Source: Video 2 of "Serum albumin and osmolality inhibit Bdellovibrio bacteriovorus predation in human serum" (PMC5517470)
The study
The authors expose B. bacteriovorus HD100, a small flagellated bacterium that attacks other Gram-negative bacteria, to human serum, saline of different osmolality and serum albumin, and test its viability and its activity against prey such as E. coli.

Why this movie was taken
It is one of two videos made to compare swimming of predator cells treated with 50 mg/ml human serum albumin (HSA) with that of untreated control cells. The files carry no descriptive caption, so it is not certain whether this one shows the treated or the control cells. It is a single grey-scale, transmitted-light-type view with no fluorescent marker; the microscope mode is not stated. Predators were grown on E. coli and passed through a 0.45 µm filter in the general protocol. Scale bar 20 µm. No clock is printed and the frame interval is not given; the file has 1197 frames, of which about 399 are distinct (many are repeats).

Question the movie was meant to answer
Do the predator cells swim in this condition, and if so how, how fast and how uniformly?

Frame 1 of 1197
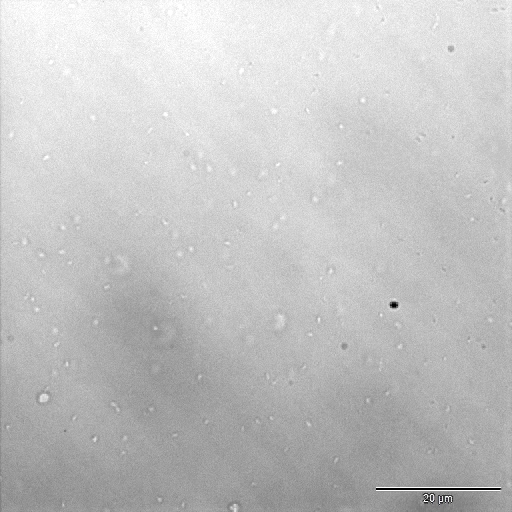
These are attack-phase *Bdellovibrio bacteriovorus*, the free-living hunting stage of a bacterium that invades other Gram-negative cells and grows in their periplasm. In this stage the predator does not grow or divide. It spends its reserves on a single sheathed polar flagellum, whose rotary motor is driven by the ion gradient across the inner membrane and, in other work, pushes cells at tens to over 100 µm per second. Swimming is therefore a readout of energised membranes as well as of the power to reach prey. The experiment asks whether serum albumin, which could coat cells, bind ions or lipids, or thicken the medium, alters that swimming; which arm this is remains unknown.

Now roughly a hundred or more predators are suspended singly across a field about 80 µm wide, most only about 0.5–1 µm long, as expected for cells that passed a 0.45 µm filter. They lie at several depths, some sharp and others blurred, and show no common orientation or extensive clumping. A few rounder bodies near 2 µm could be leftover prey, bdelloplasts (infected, rounded prey) or debris. A still frame cannot separate swimmers from cells drifting or jiggling by Brownian motion; displacement over the coming frames will.

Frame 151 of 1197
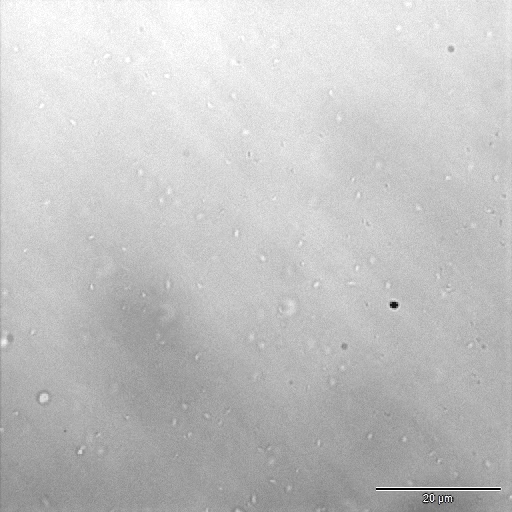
The predators are swimming. From one distinct image to the next, small cells can be followed along nearly straight paths, moving about 1.7 µm per image (middle half 1.4–2.0 µm). They head in all directions, so no current is carrying them. The larger bodies are passive tracers in the same fluid: one stays put, held near the glass, while loose ones wander only about 2–3 µm over the whole interval. Brownian motion cannot give a small cell such straight, repeated steps, so the polar flagellum, driven by an energised inner membrane, is the cause.

One encounter shows how hard a predator can push. A body about 1 µm across below the held one, perhaps a prey remnant or a non-swimming cell, keeps its place for most of the interval. A small cell meets it near frame 123, and a cell stays on its rim. From about frame 139 the pair moves off, covering some 3 µm by the end. The predator is probably driving it, since the body had not moved this way alone.

The frame interval is not known, so speed in µm per second stays open, as does the treatment arm.

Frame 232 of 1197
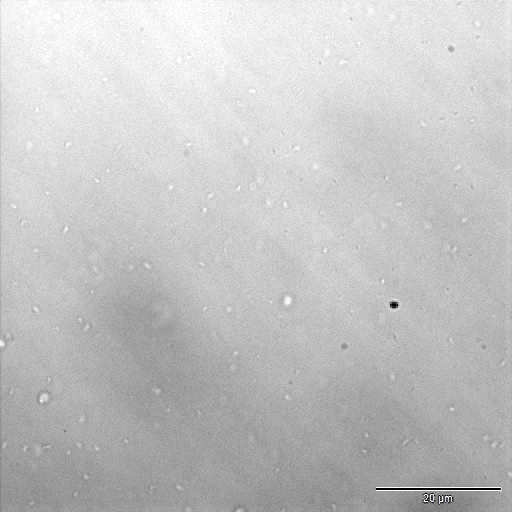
A predator is still driving the small body it met below the held one. The pair travels about 6 µm further and peaks near 0.8 µm per distinct image, roughly half the pace of free swimmers, as expected if one flagellum must drag both cells. Two cells are distinguishable in contact until at least frame 165. By about frame 183 the body has slowed, and it then blurs and only wanders, so its partner has probably left or stopped. In other work, *Vibrio cholerae* prey has been seen dragging an attached *Bdellovibrio* (PMC6232129); here the small cell appears to move the body.

Elsewhere the predators keep swimming straight at about 1.75 µm per image, with no slowing. One or more also meet the held lower-left body: a small cell lies on its rim for about nine successive images, from frame 157 to 177, and is gone by 185. That suggests a brief, reversible contact, although overlap at different depths cannot be excluded.

The larger central body sharpens from a diffuse halo to a compact spot while shifting only about 1 µm sideways, so it probably changed depth by settling or Brownian motion.

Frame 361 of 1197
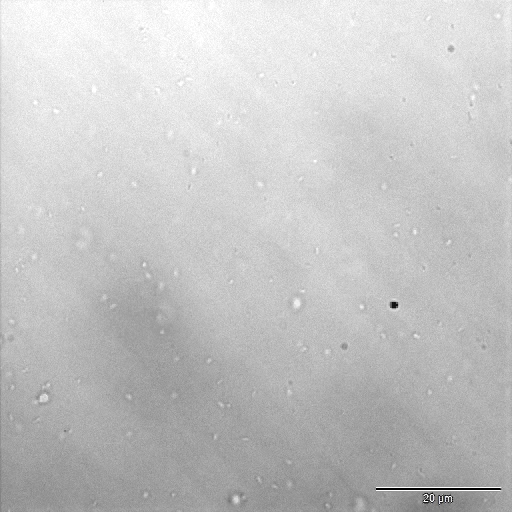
A predator has settled into prolonged contact with the held lower-left body. A small elongated cell arrives at its lower-left rim near frame 309 and is seen there in each of the next 22 or so distinct images, to the end of the interval. In that time a free swimmer would have gone more than 30 µm, so this is probably attachment rather than a crossing at another depth. The cell shifts and changes outline while it stays, as if pivoting on its point of contact. Others visit the rim around 359–361. In other work, a predator first holds its prey while it recognises it, and may then leave or commit (PMC10482364); whether this body is prey is unknown.

The rest still swim independently, with a typical step of about 1.7 µm per image and no sign of fading or aggregating. Small groups left of centre form and dissolve, as expected when swimmers cross paths.

The larger loose bodies behave passively: the central one blurs and refocuses but ends only about 1.5 µm away. Changing numbers in focus probably reflect movement through depth, not death or division.

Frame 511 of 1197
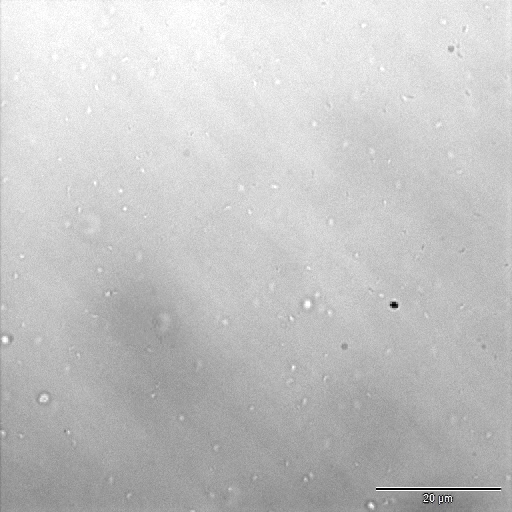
The predator on the held lower-left body stays until about frame 405–413 and then leaves, so a cell has occupied the same part of the rim for about 40 distinct images. This was a prolonged but reversible contact: no entry is seen, and the body looks the same afterwards. In other work, invasion follows attachment only after some 10–20 minutes (PMC6232129), so leaving this soon would fit a cell that had not committed, if the body is prey at all.

The free predators still swim at about 1.8 µm per image. The loose bodies offer a rough clock. The central one ends about 1.7 µm from its start after drifting back and forth, and loose bodies spread by roughly 0.06–0.08 µm² per image. For spheres 1.3–2 µm wide in water, that implies about 0.04–0.09 s between images, so the swimmers would travel at roughly 20–40 µm per second. Higher viscosity or stirring by the cells would change this estimate. It lies in the known range for *Bdellovibrio*, though well below the 160 µm per second used in one study (PMC6232129).

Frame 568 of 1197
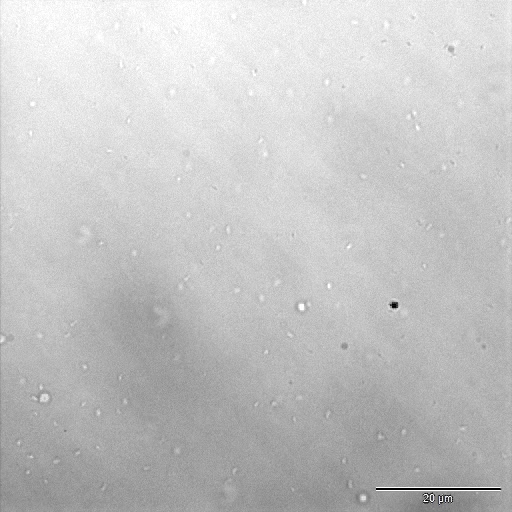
The predators are still dispersing as independent swimmers. Cells followed between successive images move about 1.7 µm at a time on nearly straight paths and in all directions, while four loose larger bodies shift only about 1–2 µm over the whole interval and in different directions, as Brownian particles would. A common current would have carried them all the same way. Flagellar motors therefore keep driving the cells, with no visible decline.

New visitors reach the lower-left body. Its rim is clear near frame 561, then a small cell approaches from frame 563 and lies against the left side, so that one or two cells are beside it by the end. They could be in contact or simply passing above or below. In other work, meeting prey in open fluid is a hit-and-miss affair of collision, and a predator that has adhered may still leave before it commits (PMC10482364). The earlier prolonged visit to this same body shows that some such meetings last, so a new attachment may be starting.

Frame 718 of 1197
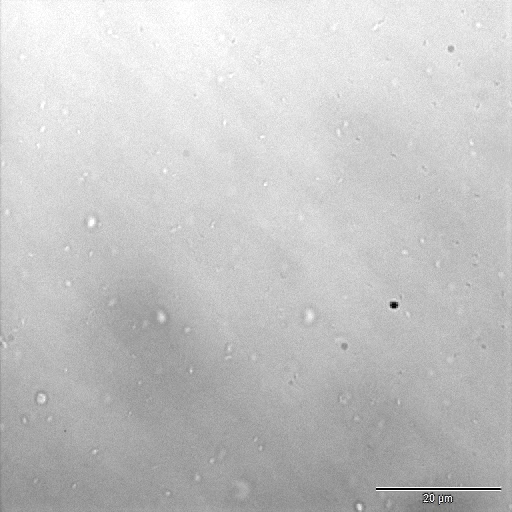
A predator again holds on to the lower-left body. After the arrivals at the left side, a small cell lies at the upper-left rim and is seen there in nearly every distinct image until about frame 637, making roughly 30 images of contact since the first approach. It is gone by about 645, with no sign of entry. Repeated visits that last this long suggest that predators stick to this body, probably reversibly, although one continuous visitor cannot be distinguished from a quick handover.

Soon afterwards, around frames 671–689, the body changes outline and shifts about 0.25 µm, as if it had rolled on a loose attachment. A small cell lies close by just before, but whether it caused the turn is not shown.

Free predators keep swimming at about 1.7 µm per image. The loose larger bodies move only about 0.5–2 µm, in differing directions, again arguing against a shared current. Two on the left sharpen gradually while the central one broadens. They may be changing depth separately, but a slow focus drift could also do this if they lie on opposite sides of the focal plane.

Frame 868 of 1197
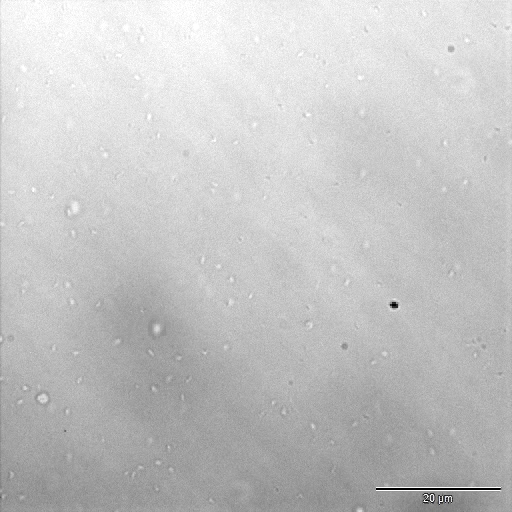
The central body probably settles onto the glass. It drifts about 1.3 µm overall, is compact and bright until near frame 841, then becomes a faint ring and stops wandering by about frame 865. Sedimentation followed by sticking best explains the loss of motion together with the change in focus, because a free body of this size had been wandering all along. Two small cells are close to it around frame 851–853, but a role for them is only a guess.

The predators themselves do not slow: free swimmers still move about 1.7 µm per image. The other loose bodies wander separately, the upper-left one about 3.6 µm up and leftward, the left-of-centre one about 2 µm down, so a shared current is not supported.

Two small cells touch or overlap the left-of-centre body late in the interval, then are gone, and one lies beside the upper-left body at the end, too briefly seen to call it attachment. Because the lower-left body keeps nearly the same ring throughout, the sharpening and blurring of the others are probably independent changes of depth, which weakens my earlier focus-drift caution.

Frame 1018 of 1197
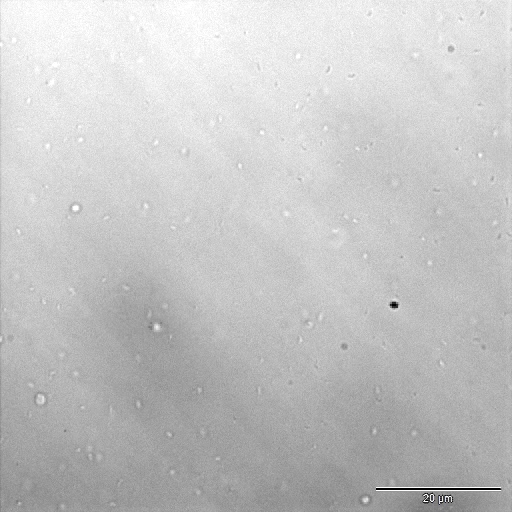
Two predators become held at the surface in the upper part of the field, right of centre, and one of them spins. It swims in near frame 897 and halts at once, showing the curved body of an attack-phase cell, about 1.2 µm long. It then turns mainly in one sense, about 35–80° per image, making nearly a full turn across seven successive images. Brownian turning should reverse at random, so its flagellar motor is probably still running while the cell is tethered by the flagellum or a pole. From about 929 it appears nearly end-on, then lies down and hardly turns after about frame 985. Its neighbour arrives near 893, also end-on at first, and turns after about 941.

The settled central body stays fixed as the small mid-field ring. A small cell sits on its upper rim for about 12 images, from 985 to 1011, then leaves: another prolonged, reversible contact.

Free predators still move about 1.7 µm per image. The two loose bodies on the left finish almost where they began, so there is no steady drift.

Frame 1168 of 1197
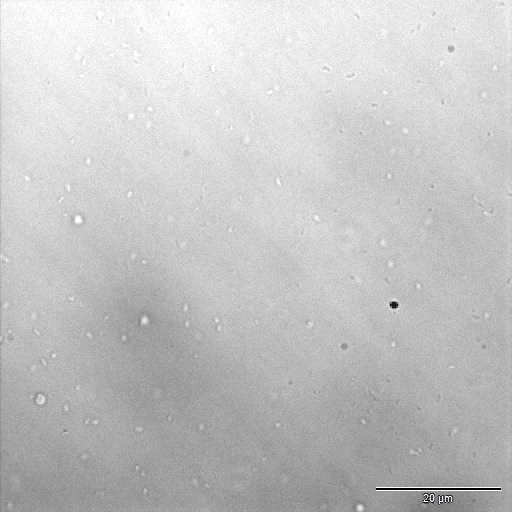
The two surface-held predators remain in the upper field, while free cells keep swimming past them at about 1.7 µm per image. The right-hand one lies flat and no longer turns, so its motor may have stopped or its body may be stuck along its length. The left-hand one keeps changing its posture: it swings between steep and nearly horizontal, stands end-on from about frame 1089 to 1139, then lies down again. That is how a cell fixed at one pole would move, driven by its flagellum or by Brownian motion. So a small held fraction stands out against a population that is otherwise motile.

The lower-left body has another lasting contact. A slender small cell projects from its upper rim for about 14 distinct images, from frame 1083 to 1117, and then is gone, again without entry.

The central body stays fixed where it settled. The two loose bodies on the left shift only about 1.5–2 µm over the interval, in differing directions, so no current explains the swimmers. The structures beside the left-of-centre body are gone, so no lasting attachment to it is seen.

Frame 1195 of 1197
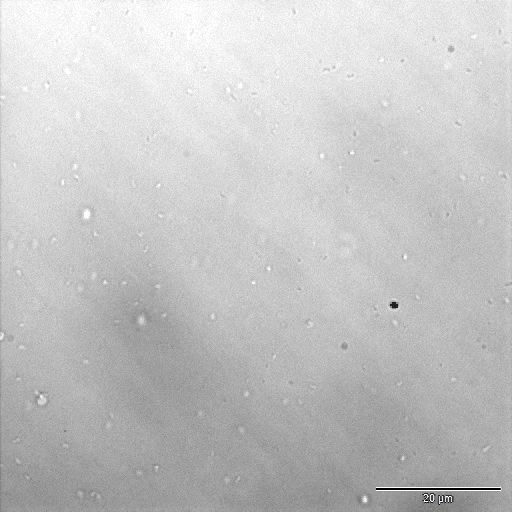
The lower-left body gains another predator contact as the movie ends. Its rim is clear at about frame 1167, a small cell appears on the left at 1169, and from about 1179 one or more lie along the upper rim in every distinct image to the end. Their position shifts, so they may be attached cells pivoting or successive visitors. Earlier contacts with this body lasted longer and still ended in departure, so this one need not be commitment. Entry is not seen, and at 10–20 minutes after attachment in other work (PMC6232129) it would not be expected in so few images.

The two held cells in the upper field keep their places, the right-hand one flat and still. The central body also stays fixed, while the loose bodies on the left shift about 0.7–1.6 µm.

Free predators go on swimming straight, with steps of about 1.5 µm per image in the few followed here, within the spread seen before. Most of the population therefore swims independently to the end, with a few held or attached cells. The treatment arm stays unresolved.

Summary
Attack-phase *Bdellovibrio* is a non-dividing hunter. An ion gradient across its inner membrane powers a polar flagellum, so swimming reports energised membranes and brings cells into collision with prey. No clock is available, so times are frame numbers.

From frame 1 a hundred or more small predators swim singly, on nearly straight paths in all directions, about 1.7 µm between distinct images. This step hardly changes through 361, 568, 868 and 1168. Larger bodies act as passive tracers and only wander, so flow does not explain the motion.

Predators also interact with bodies and surfaces. By frame 151 one has met a small body and appears to drive it off, some 8–9 µm by about 183. Small cells sit on the lower-left body for long periods, about frames 309–410 and 563–637, more briefly at 1083–1117, and again at the end; entry is never seen. The central body probably settles on the glass near 865. Two comma-shaped predators become held at the surface near 893–897, and one spins before coming to rest.

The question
Yes, most predators swim in this condition. They follow smooth, nearly straight paths, turning about 8° per image, with no preferred direction. Speed is fairly uniform: the middle half move 1.4–2.1 µm per image, and the typical value stays at 1.7–1.8 µm from frame 1 to 1168, with no slowing. Taking the wandering of the loose bodies as a rough clock gives perhaps 0.04–0.09 s per image, hence about 20–40 µm per second; this depends on their true size and on the viscosity. Apart from the four main larger bodies, fewer than one in ten followed objects barely moved, and these still include other large bodies and held cells, so non-swimmers are few. Reversals were not measured, and short paths partly reflect cells leaving focus.

The companion movie has shorter steps, about 1.4 µm per image, and nearly half of the followed objects hardly move. That is a real contrast only if both were recorded at the same rate and similar focus. Nothing in either movie identifies the albumin arm, so no effect of albumin can be assigned.

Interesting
1. Predators contact the lower-left body repeatedly, as at 361, 568 and 1195, and the two longest visits last about 30 and 40 distinct images before the cell leaves. Reversible attachment is likely; whether the body is prey is unknown. In other work entry follows attachment by 10–20 minutes (PMC6232129), far beyond this movie on the rough clock above. Labelled prey and fluorescent predators filmed for longer would show which contacts commit.

2. A small body stays put until a predator reaches it, then moves with a cell on its rim, around frame 151, at up to about half the free-swimming pace. Towing or pushing by one flagellum is likely. Repeating this with inert beads of known size would measure the thrust, and beads against prey would show whether adhesion is specific.

3. One held predator turns nearly a full circle in one sense within seven images after frame 909, then lies flat and still, as at 1018. A running motor with a tethered flagellum or pole is likely; why it stops is a guess. Filming tethered cells with and without a protonophore (which collapses the proton gradient), on coated and bare glass, would separate motor stopping from sticking.

